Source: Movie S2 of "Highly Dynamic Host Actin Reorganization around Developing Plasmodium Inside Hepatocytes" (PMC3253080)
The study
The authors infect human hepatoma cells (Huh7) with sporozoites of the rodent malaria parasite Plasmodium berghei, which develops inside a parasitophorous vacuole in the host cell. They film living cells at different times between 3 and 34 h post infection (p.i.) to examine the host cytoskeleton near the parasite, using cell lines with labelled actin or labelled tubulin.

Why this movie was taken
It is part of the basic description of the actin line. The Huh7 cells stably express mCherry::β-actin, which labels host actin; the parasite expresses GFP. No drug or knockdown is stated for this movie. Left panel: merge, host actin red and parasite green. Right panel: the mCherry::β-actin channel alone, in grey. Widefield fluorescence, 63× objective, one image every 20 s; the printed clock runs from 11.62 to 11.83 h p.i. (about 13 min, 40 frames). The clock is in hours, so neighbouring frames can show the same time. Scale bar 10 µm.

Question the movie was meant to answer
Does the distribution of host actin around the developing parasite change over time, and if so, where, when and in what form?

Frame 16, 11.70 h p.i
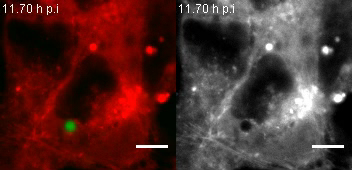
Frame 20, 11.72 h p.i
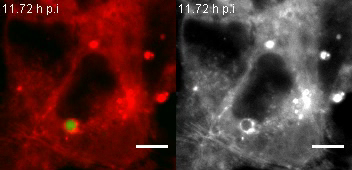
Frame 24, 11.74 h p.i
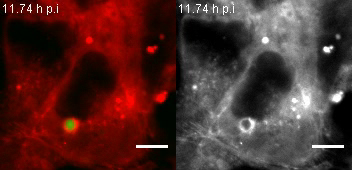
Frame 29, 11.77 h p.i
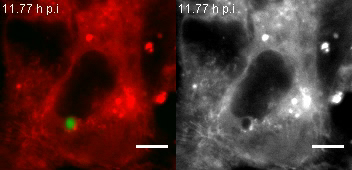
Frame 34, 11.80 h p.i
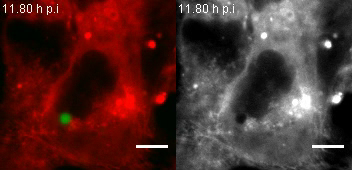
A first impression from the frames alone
The host builds and removes one complete mCherry::β-actin shell around a parasite that looks unchanged beforehand. Frames: the vacuole is a dark hole without a coat for about 6 min. A small patch appears in frame 19, a nearly closed ring in frame 20, a peak around frames 21-22, then a one-sided arc by frames 28-29 and no rim in frame 31. The hole also turns grey, which fits actin above and below the parasite. Established: transient actin flashes occur on phagosomes. Inference: a threshold-like nucleation pulse on the vacuole membrane, with rise (about 20-60 s) faster than decay (about 2-3 min), suggests an excitable positive-feedback switch rather than gradual recruitment. No growth step or other parasite change precedes it.

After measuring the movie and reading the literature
Host actin briefly coats a malaria parasite's vacuole
In one infected liver-derived cell, host actin wraps the malaria parasite's compartment within about 20–60 seconds and mostly clears over about three minutes, an event the original paper already reports; what triggers it cannot be told from this movie.

For six minutes the parasite's vacuole is a dark, round hole in the host's actin signal. Then, beside the nucleus, actin gathers at its lower-right edge and closes around it. In this one event the rim goes from 6% to 66% of its full rise in a single 20 s interval, peaks at frame 22, and fades over about three minutes to an arc on the side where it began. At the peak 99% of the rim is above background. Sharpness, mean brightness and parasite GFP are steady at onset, and none of 131 random sites rises as much. The event is real. Display clipping and sampling make its kinetics approximate, and without z-stacks a closed shell is inferred.

The first reader's 'removes' is too clean: the parasite steps about 1.5 um off the arc at frame 31, while actin stays at that site for minutes. The parasite also becomes somewhat oval during the decay, but a parasite in the tubulin movie reaches the same axis ratio by one of my two measures (1.17). I therefore do not claim that actin deformed or pushed it.

The mechanism is untested. No inhibitor, lipid or membrane marker is present, and one unresolved rise cannot show a threshold or a refractory period. Actin accumulates in 3 of 3 other P. berghei actin movies, yet 0 of 3 show an isolated flash: S4 and S5 fluctuate in a graded way, and S6 stays coated for about two hours. The tubulin movie and the one bead measured show no flash. A brief external trigger followed by disassembly fits as well as an excitable switch; flashes on Cryptococcus phagosomes have the same minute scale, need WASP-Arp2/3 and follow membrane permeabilisation.

The source paper reports the finding. Movie S2 is captioned as a transient, symmetrical reorganization, Fig 1A plots the ring at 11.72 h, and the text compares such events with phagosome actin dynamics. I opened Figs 1, 3, 6, S3 and Table S1; Fig 2, a frequency plot, was left unopened when the budget ran out.

What remains is a lead. Movie S6 appears to show the same parasite half an hour later (correlation 0.84 against 0.41-0.49), then heavily coated and lost by about 14.3 h. It is one parasite, with a gap, a possibly blurred first frame and gradual GFP loss, and only 4 of 77 actin-associated parasites disappear. It does not show that flashes predict elimination.

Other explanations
1) Permanent coat moving into focus: about 0.02. Against: sharpness is flat, the parasite's GFP peak is unchanged at onset (162, 159, 156, 161 in f18-21), no rim before. A small late z movement at f31 is possible (GFP peak 164 to 154).
2) Actin-rich cytoplasm or vesicles displaced against the vacuole: about 0.05. For: the bright juxtanuclear patch dims while the ring is bright (saturated pixels 375 in f18 to 236 in f26). Against: the whole perimeter brightens in 20-60 s with no stream seen arriving, and other cytoplasm is steady.
3) GFP bleed-through, exposure change or splice: below 0.01. GFP, mean image and frame differences are steady.
4) Externally triggered pulse instead of an excitable switch: not separable here. Precedent: 95% of Cryptococcus phagosomes become permeable before expulsion, immediately followed by a flash. Untested in this cell.

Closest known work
PMC3253080 (source, opened): same event, same movie, reported and plotted. Left over: approximate kinetics of this one event, and the likely S2-S6 identity.
PMC2920849, Johnston and May 2010 (passages opened): nearest outside paper. Repeated 1-2 min actin flashes forming cages on Cryptococcus phagosomes, WASP-Arp2/3 dependent, following permeabilisation. Same: transient cage, minute scale. Differs: macrophage, fungus, mechanism tested. It cites the Listeria and latex-bead flash papers, which I did not open.
PMC3469565 (passages opened): Chlamydia inclusion actin coats, contrasted with flashes on other vacuoles.
PMC5995216 (passages opened): review citing the source for an actin cage around Plasmodium.
PMC5056443 (abstract only): actin cycling on and off mitochondria.

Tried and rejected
Focus change, drift, exposure change, GFP bleed-through and random-site fluctuation were tested and rejected. Single-exponential decay fit rejected (tau 141 s with offset -41). Deformation by actin withdrawn as a claim: S1 reaches the same axis ratio, 1.17, in a check. Slow pre-rise not claimed. Bead control is one bead with an autofluorescent ring, so weak. S3 left panel excluded as a duplicate. Searches for later work on Plasmodium flash kinetics or the S2-S6 link found none.

